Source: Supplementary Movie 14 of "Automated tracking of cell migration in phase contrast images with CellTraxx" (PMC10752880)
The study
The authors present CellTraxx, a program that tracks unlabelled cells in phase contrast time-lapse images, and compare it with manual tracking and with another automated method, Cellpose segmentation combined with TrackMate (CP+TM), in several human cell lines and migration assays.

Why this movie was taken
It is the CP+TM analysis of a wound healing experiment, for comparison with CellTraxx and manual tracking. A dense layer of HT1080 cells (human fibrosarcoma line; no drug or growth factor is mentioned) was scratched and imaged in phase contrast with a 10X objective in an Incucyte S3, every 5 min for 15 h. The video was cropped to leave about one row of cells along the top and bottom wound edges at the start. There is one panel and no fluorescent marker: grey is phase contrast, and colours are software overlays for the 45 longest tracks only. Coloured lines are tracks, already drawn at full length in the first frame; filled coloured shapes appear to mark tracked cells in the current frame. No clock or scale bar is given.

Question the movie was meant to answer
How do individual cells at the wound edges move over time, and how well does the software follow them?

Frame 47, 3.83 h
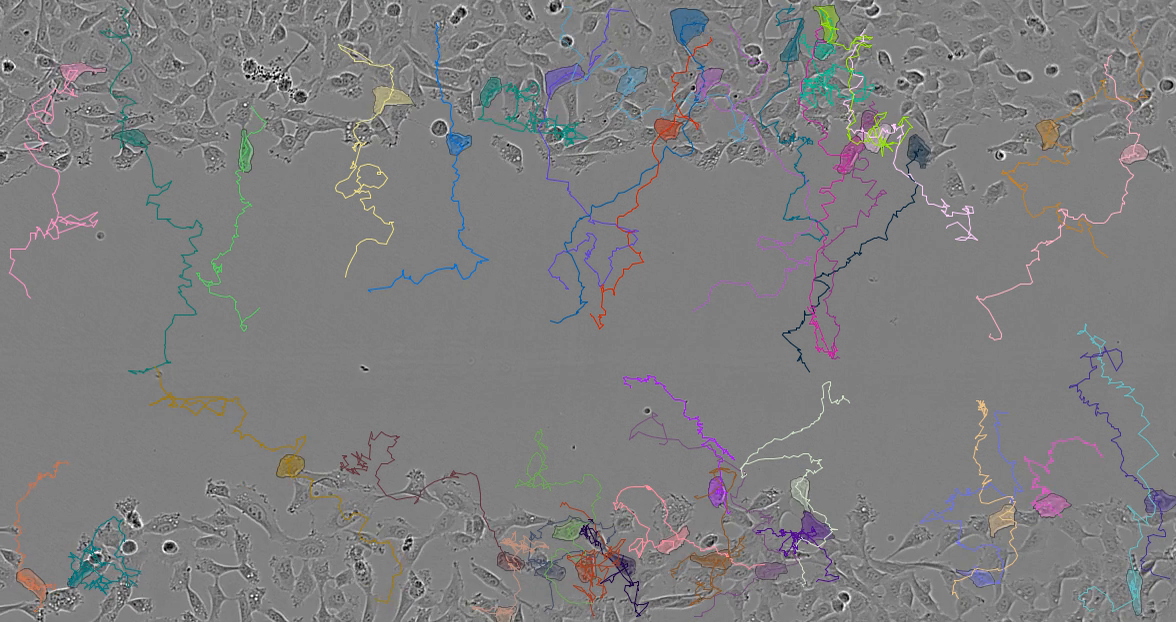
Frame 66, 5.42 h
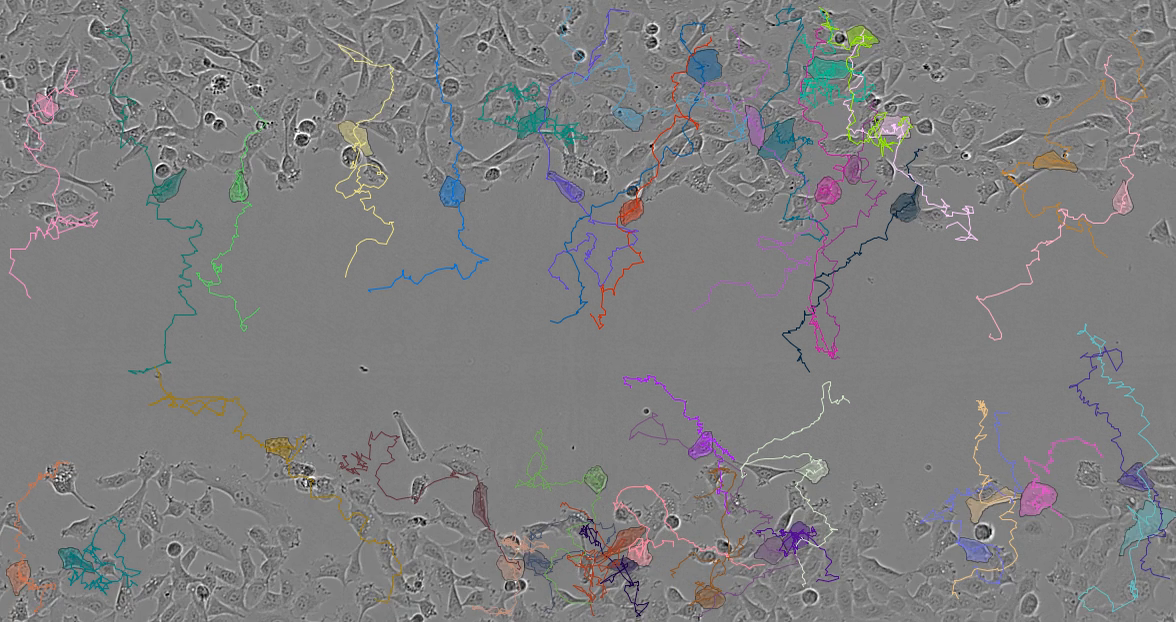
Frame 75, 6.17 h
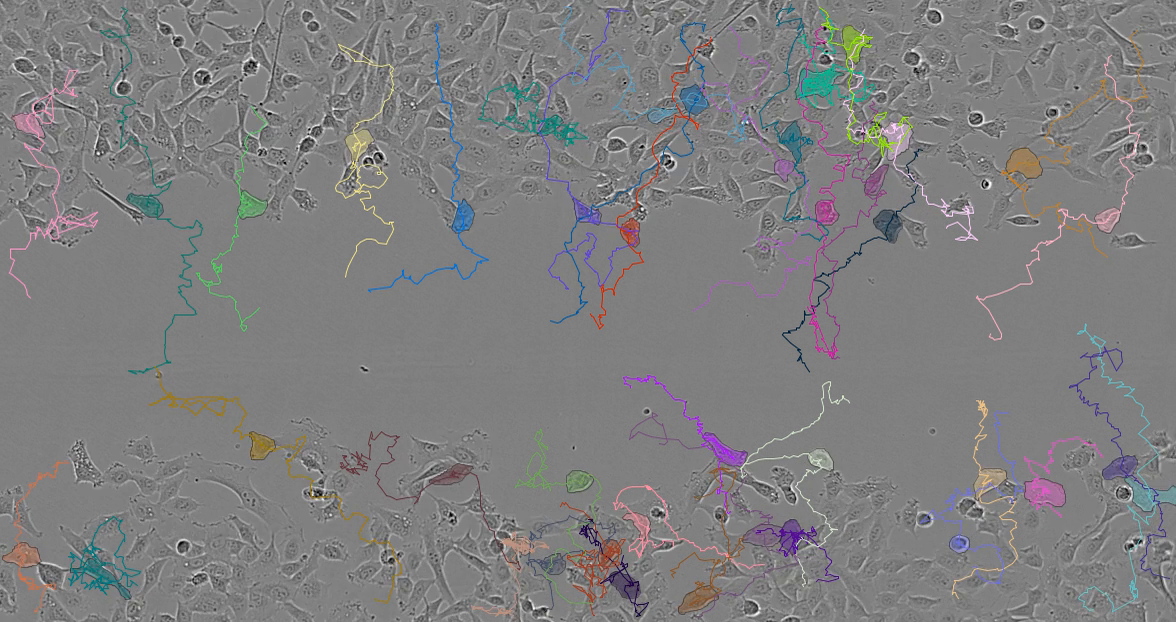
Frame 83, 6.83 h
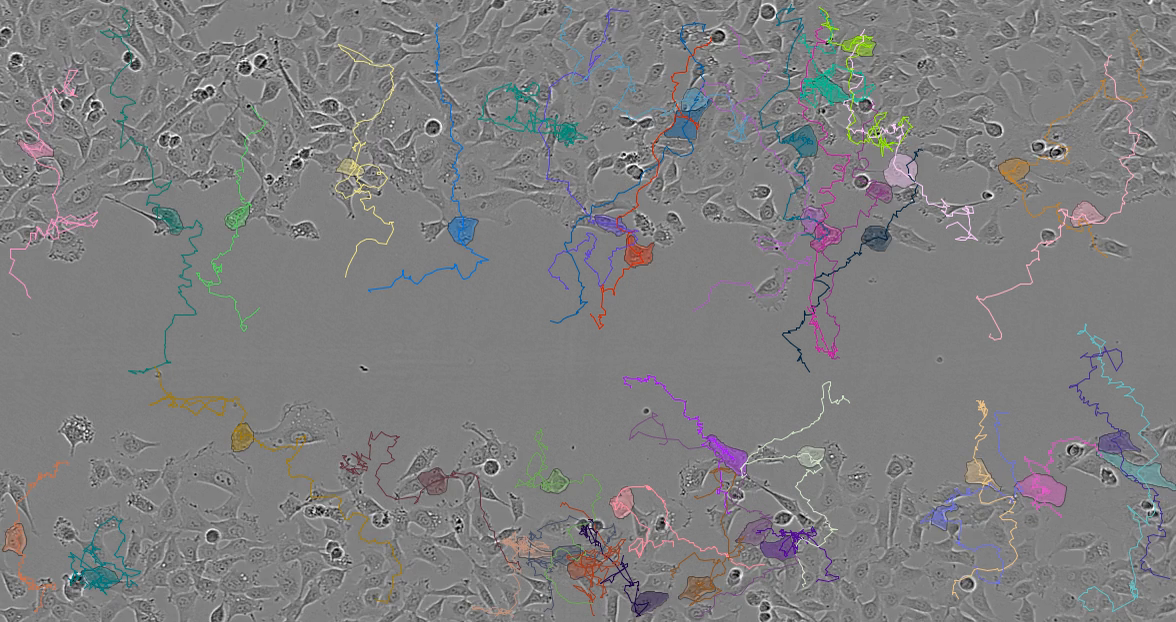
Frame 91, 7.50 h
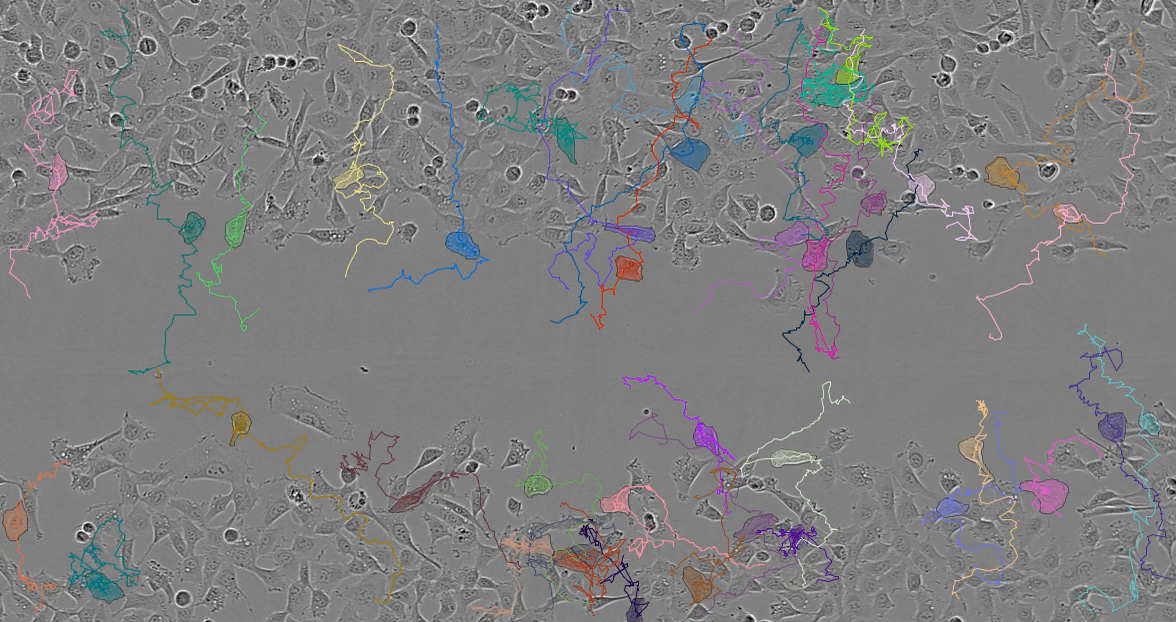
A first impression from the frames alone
A follower appears to retrace a leader's oblique path about four hours later. Seen in frames: the drawn tracks of these two cells run side by side along the same slanted route into the gap. The blue-tracked cell is near the leader's 3.0 h position at about 6.8 h, and near its 4.25 h position at about 8.5 h. The route slants along the wound, so simple inward expansion does not fully explain the match. Inference: with a delay of hours, direct contact alone is a weak explanation. Cells might follow deposited matrix, vesicle trails or retraction fibres, or a lane kept open by their neighbours. From memory of other work, HT1080 cells have been reported to leave exosome trails that other cells follow. The alternative is passive streaming of the whole neighbourhood in one direction.

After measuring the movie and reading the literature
Two cells share a route; trail-following not shown
One cancer cell took nearly the same slanted way into a scratch as another had about four hours earlier, but it is one hand-picked pair, other front-and-rear pairs overlap about as well, many other cells crossed the way in between, and no general habit of following trails was found.

The first reader saw a blue-marked cell appear to retrace the slanted route of a red-marked cell about four hours later, and suggested a left-behind trail.

The overlap is there, in one pair. Red at 3.0 h and blue at 6.8 h lie within 13 px, as do red at 4.25 h and blue at 8.5 h. Separation is smallest at a 4.0 h lag, and blue stays on average 22 px, about one cell width, from red's path. The blank gap does not drift. Red's mask merges with a neighbour at frames 33-40, red is foremost only from about frame 55, and it divides at about 136. The central overlap follows a visibly continuous blue cell.

Evidence against my reading comes first. When other cells' tracks are moved to blue's start and compared over equal lengths, only 8 of 52 fit red as well; 1 of 15 unmirrored upper-margin tracks and 0 of 8 long unmirrored ones do. My first count, 13 of 52, was inflated by short tracks. So the match is closer than most random placements, largely because both cells lean left.

Three things keep this from being trail-following. First, the pair was chosen by eye, and it is not exceptional: it ranks second among 6 real leader-follower pairs, and 5 of the 6 overlap more than half their surrogates. Six pairs cannot say whether that is shared lean or weak following. Second, without the lean the bends do not correspond (r = 0.07), though a loose follower might not show this. Third, the path looked occupied about 90% of the time in between, with cells and divisions visible in the lane, so any deposit was crossed repeatedly.

Field-wide, cells passing one spot 2-5 h apart share no sideways motion: 0.019 +/- 0.026 over 758 pairs in Movie 13 and 0.045 +/- 0.034 over 619 in PC-3 Movie 17. Simulated followers in 20% of pairs give about 0.2, so a common effect is excluded and a rare one is not. Movie 8 shows no polar alignment, with marginal axial values.

Local streaming stays possible: front cells drifted left with red, but not, on average, when blue did; two tracked neighbours of blue did move left.

The source figure does not analyse such pairs and remarks on track-following only in collagen. HT1080 trail-following itself is published with labelled exosomes. Seen: overlap and shared lean. Untested: cause. Most likely coincidence plus shared lean.

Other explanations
1) Following matrix or vesicle trails, about 10%. For: known in HT1080 (PMC7190671); length-matched ranks above; blue's -77 px leftward run at frames 96-120. Against: red's path points looked occupied about 90% of the time between red and blue (12 points, texture test that halos and line inpainting could inflate), and frames show several cells and divisions in the lane, so no private trail; bends differ; no field-wide effect. Not excluded: a loose follower (scatter 15-20 px) has median bend r only 0.17-0.33, and followers in under about 10% of pairs would be missed.
2) Local streaming, about 17%. For: front cells at x 430-720 drifted left at -12.6 px/h when red did (SE 6.4 at x 430-560, n 10; 3.8 at x 560-720, n 13); both tracked neighbours of blue at frames 96-120 moved left, at -28.9 (80 px away) and -8.6 px/h (129 px away). Against: front cells at x 560-720 then averaged +3.3 +/- 3.3 px/h (n 23), though they lie ahead of blue; ring flow vs blue r = 0.02 in vx and -0.43 in vy over 11 windows, from a flow that under-reads (slope 0.24-0.35). Two neighbours cannot settle it.
3) Open lane or contact chain through the cells between, about 5%: plausible from a check, untested.
4) Tracker swaps, about 3%: possible at red 33-40 and blue 133-145, but the central overlap (blue 83-117) follows one visibly continuous cell.

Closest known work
PMC7190671 (opened, passages) is nearest: HT1080 cells leave CD63-positive exosome trails and migrate along or towards them in 2D and 3D (186 cells in the 2D figure; pathfinding index median 1). Same line and idea; theirs is measured with labelled trails, ours has no trail marker, a crowded lane and one pair. What is left as new: nothing established, only an untested hint that route re-use might persist in a crowded wound margin. PMC8257581 (opened, passages): MDCK cells leave long-lived fibronectin and laminin footprints guiding later paths, on micropatterns. PMC9091308 and PMC12826496 (not opened, abstracts): EV-rich trails in MCF10CA; a model of exosome-guided followers. PMC10752880, the source: track-following in collagen.

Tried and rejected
First null (13 of 52) replaced: it compared short surrogates with the whole of blue; length-matched gives 8 of 52. Block-matching flow: correlation 0.22, not used. ILK flow: r 0.47 and 0.62 against tracks, slope 0.24-0.35, qualitative only. CP+TM same-spot correlation in Movie 14: 10-30 pairs at 1-5 h within 12 px, negative or undefined, too few. Movie 13 at 3-4 h: 0.070 +/- 0.068 (<8 px) and 0.006 +/- 0.046 (8-16 px); at 4-5 h -0.109 and -0.035; small positive values at 30-80 px (0.03-0.07) show a weak broad shared lean; short-lag <8 px values (0.156 +/- 0.068, 0.119 +/- 0.050) may be broken tracks of one cell. Movie 8: polar alignment at 3-5 h -0.009 +/- 0.031 (<8 px), slightly negative farther out; nematic 0.062 +/- 0.029 at 3-5 h and 0.105 +/- 0.053 at 0.5-1.5 h (<8 px), each about 2 SE and uncorrected for many bins, a lead that goes against a complete null. Surrogates include mirrored copies and fragments, so they are not independent; SEs resample track pairs, not cells.

